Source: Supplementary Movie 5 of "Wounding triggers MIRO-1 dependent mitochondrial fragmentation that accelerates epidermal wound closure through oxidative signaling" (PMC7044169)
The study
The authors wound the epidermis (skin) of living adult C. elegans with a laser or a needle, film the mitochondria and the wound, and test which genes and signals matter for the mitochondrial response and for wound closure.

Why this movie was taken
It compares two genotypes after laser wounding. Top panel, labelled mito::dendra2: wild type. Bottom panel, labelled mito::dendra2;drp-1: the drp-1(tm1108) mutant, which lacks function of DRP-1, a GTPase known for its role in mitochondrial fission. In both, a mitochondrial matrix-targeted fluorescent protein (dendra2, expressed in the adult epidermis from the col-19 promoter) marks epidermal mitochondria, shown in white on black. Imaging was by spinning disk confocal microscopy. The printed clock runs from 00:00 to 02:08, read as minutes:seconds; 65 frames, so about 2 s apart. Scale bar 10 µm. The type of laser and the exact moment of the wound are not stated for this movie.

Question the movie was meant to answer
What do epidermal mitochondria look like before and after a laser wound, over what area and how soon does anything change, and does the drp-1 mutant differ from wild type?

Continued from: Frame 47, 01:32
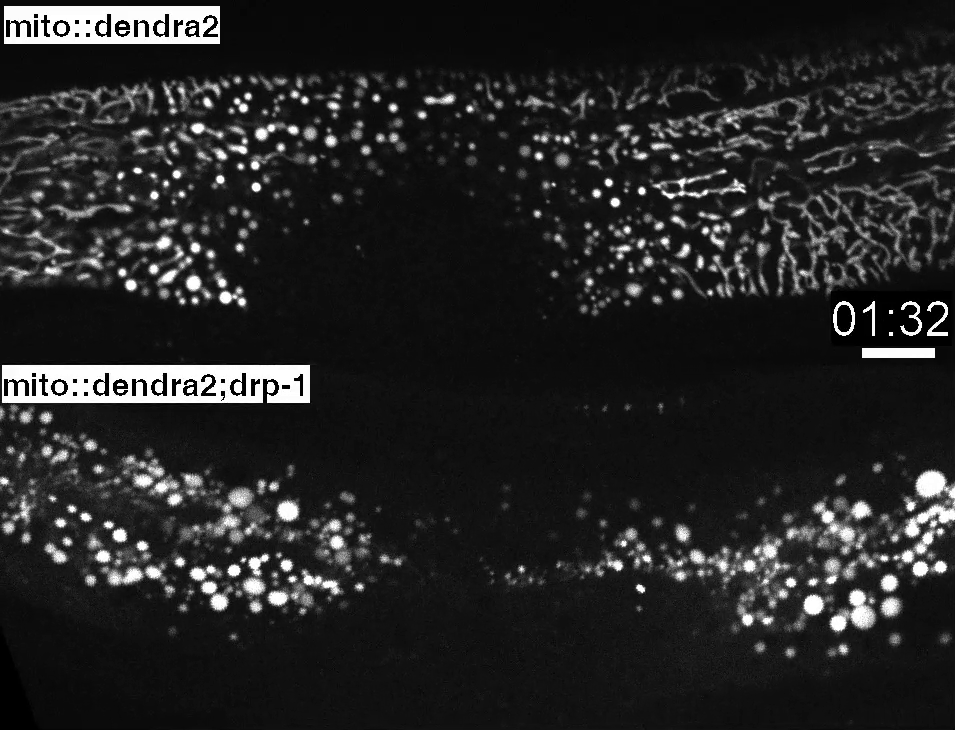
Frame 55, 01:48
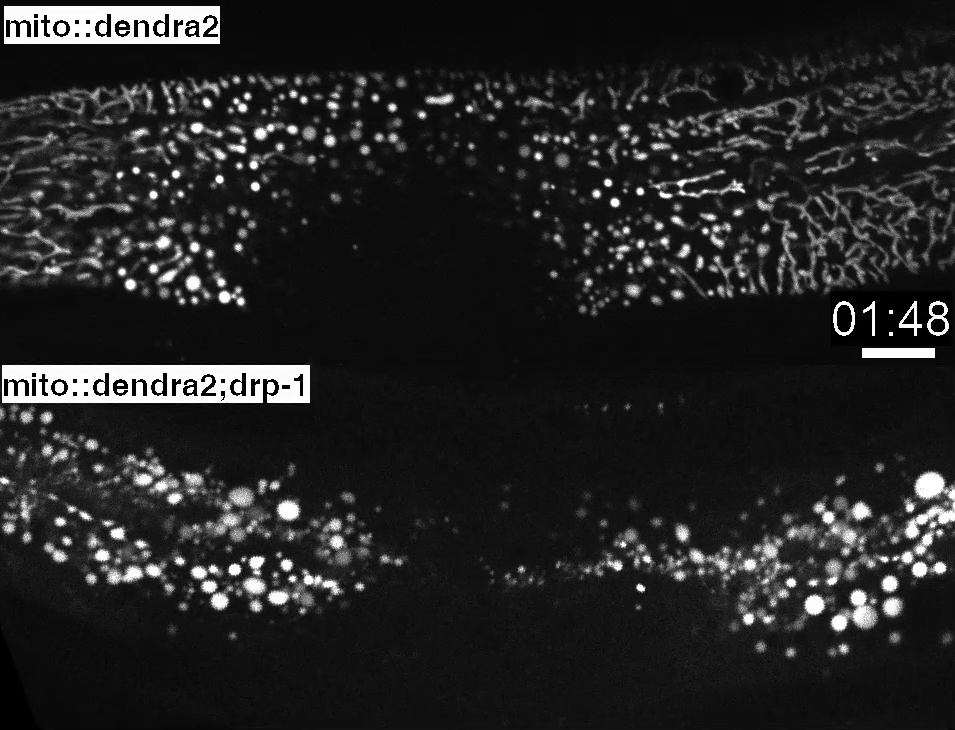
Wild-type conversion continues slowly, while *drp-1* shows the first hint of the opposite change. At the edge of the wild-type converted zone, the pieces of the recently split lengthwise tubule shorten into ovals, and round bodies 15-25 µm beyond that margin rise from about 14% to 20% of the mitochondrial area. Branched outer hyp7 tubules and the bright piece of probable seam keep their shapes, so spread remains slow and local, and nothing visibly rejoins. Neither gap refills, as the margins shift by well under 1 µm.

In *drp-1*, the outer part of the late-beaded row, roughly 50-60 µm from the wound, stops looking like plain spheres. From about 01:40 its smaller beads stretch towards one another, gaining faint tails along the line of the former tubule, while larger beads nearer the wound stay round. Nearby bodies keep their sharpness, so a focal change alone is an unlikely explanation, though a small tissue shift could bring links into view. Matrix may be flowing back into thin links that never severed.

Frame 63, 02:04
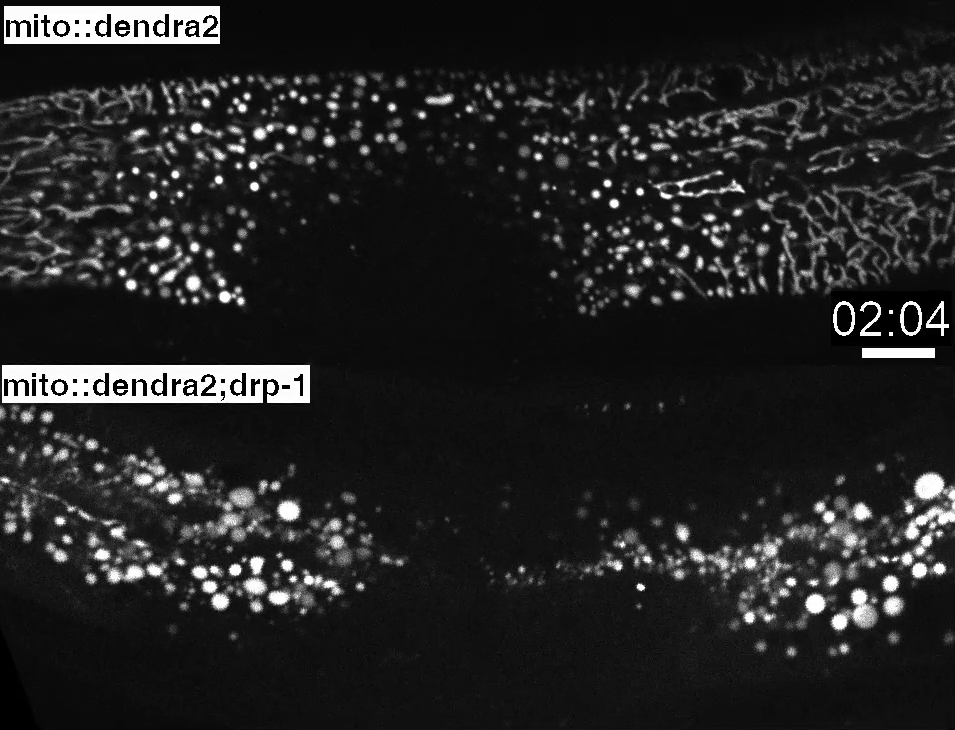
The *drp-1* mutant may now be starting a local recovery. In the outer part of the late-beaded row, roughly 50-60 µm from the wound, the tailed beads of 01:48 join over about 8-10 seconds into a thin, nearly continuous strand with small swellings, which extends farther along the former tubule's path and stays that way through 02:04. Bodies around it keep their sharpness, so a focal shift is unlikely to be the whole cause, though not excluded. If real, the likeliest route is reversal of pearling: as membrane tension or swelling eases, matrix flows back through thin links that were never severed. True fusion is also possible, and this marker cannot separate the two. Pearling that reverses to a tubule is known in other cells (PMC13627768). The larger beads of the same row nearer the wound, and the opposite arm, stay rounded, so any recovery is patchy.

Wild-type spheres, seam beads and outer branched tubules mostly hold. A few ovals at the edge of the converted zone round a little further, with no visible rejoining, so the two animals now differ in direction as well as shape. Neither gap refills.

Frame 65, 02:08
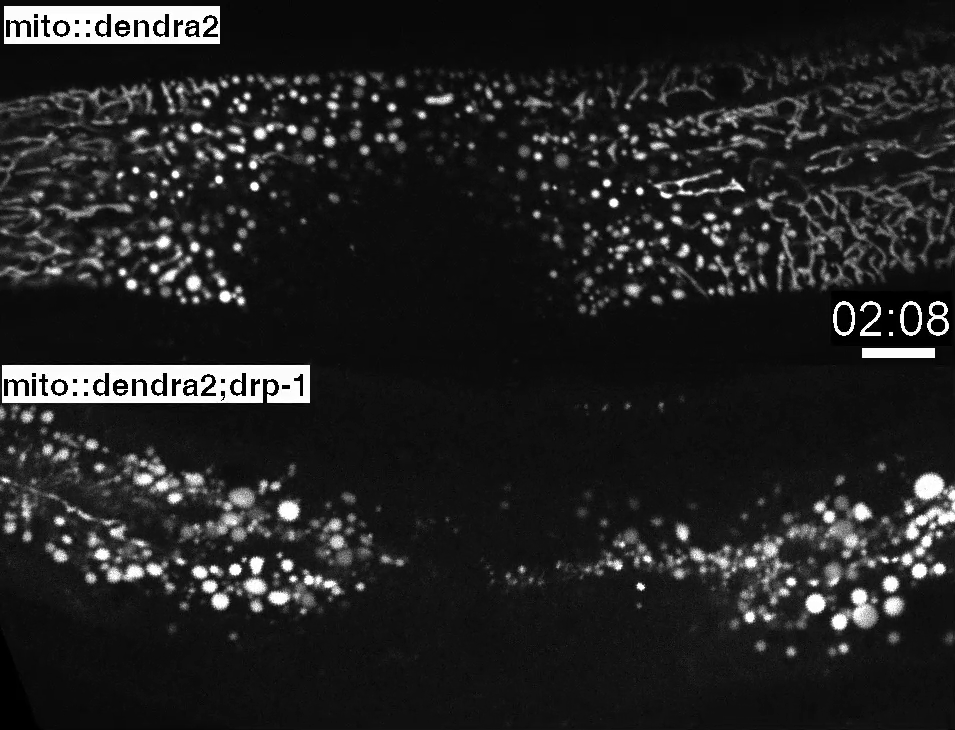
Neither epidermis changes clearly over these last four seconds, so both end the movie about two minutes after wounding with no general recovery. In wild type, spheres and short rods extend roughly 15-30 µm beyond the gap margins and then give way over a few micrometres to branched hyp7 tubules. Such a steep transition within one shared cytoplasm suggests a threshold, but not one fixed at the start, because tubules near this edge kept dividing for more than a minute. A bright branched piece of probable seam survives right beside beads, so local differences in the mitochondria or their compartment may matter too.

In *drp-1*, the thin strand far from the wound persists but does not spread to the larger beads of its row, so recovery remains tentative. Otherwise the long tubule has broken up along nearly all its visible length, out to the field edge about 60 µm from the wound. Conversion is therefore no less complete without DRP-1, and the movie argues that DRP-1 is not required. That agrees with a review of this response, which names the calcium-sensitive protein MIRO-1 instead (PMC7855202). One animal per genotype cannot rank speed or extent. Neither gap refills, and resealing cannot be judged from this marker.

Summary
Most of the adult epidermis is one syncytium, hyp7, so injury signals can travel through shared cytoplasm. Wild-type mitochondria start as a branched network. The *drp-1* matrix is already clumped into swollen, thread-linked bodies beside one long tubule. At 00:10 the laser clears mitochondria from both epidermises. Wild-type seam beads within one 2-second interval, out to about 60 µm, while hyp7 tubules by the gap first thicken, then mostly round into spheres by 00:44.

Wild-type conversion then slows but keeps advancing: tubules at the edge of the converted zone and along the far body edge split into dots, one of them visibly at about 01:24-01:28. Distant tubules stay branched. In *drp-1*, stalked bodies and threads beside the wound become dots at once. One arm of the long tubule beads between 00:14 and 00:18; the other beads from its far end by 00:14 and along its middle by 00:44, then rounds by about 01:24. Swollen bodies lose visible threads, and two pairs coalesce between about 00:20 and 00:34. From about 01:48 a thin strand reappears in the outer part of the late-beaded row. Early calcium entry, swelling or membrane tension could drive conversion. Neither gap refills.

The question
The movie answers the question largely. Before wounding (00:00-00:08), wild type is networked and *drp-1* is clumped with a long tubule. Both respond within 2 seconds (00:08 to 00:10). Beyond the roughly 40 µm wild-type gap, spheres and short rods extend about 15-30 µm in hyp7 by 02:08, with branched tubules farther out. The mutant's tubule breaks up along nearly all its visible length, to the field edge about 60 µm from the wound, over about 2 to 35 seconds. Wild-type hyp7 takes as long, so the movie shows that wound-induced breakup of the matrix does not require DRP-1 and gives no clear sign that DRP-1 speeds it. A review of this response agrees and names the calcium-sensitive protein MIRO-1 instead (PMC7855202). One animal per genotype, unequal starting shapes and possibly unequal wounds prevent ranking extent, and a matrix-only marker cannot separate true division from pearling.

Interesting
First, mutant bodies coalesce while the nearby tubule fragments (about 00:20-00:34). Matrix may drain through links left by failed fission, or the bodies may fuse. Two pairs join clearly, but the mechanism is uncertain. Photoconverting dendra2 in one body, with an outer-membrane marker, with and without *fzo-1* or *eat-3*, would distinguish these.

Second, wild-type conversion has a fast phase and a slow one: seam beads within 2 seconds, whereas round bodies 15-25 µm beyond one gap margin rise from about 2% of mitochondrial area at 00:44 to 29% at 02:08, and the network farther out does not change. A branched piece, probably seam, survives among the beads throughout. Delayed calcium, slow division or local membrane potential could explain this. I am fairly sure of the two phases and unsure of the cause. Z-stacks with calcium and membrane-potential sensors and a seam membrane marker would test it.

Third, the mutant's late-beaded row regains a thin strand by 02:08. Matrix may flow back through uncut links as pearling reverses (a reversal known in other cells, PMC13627768), or mitochondria may fuse. My confidence is moderate, since nearby bodies stay in focus. The same photoconversion test in one bead of this row would separate them.

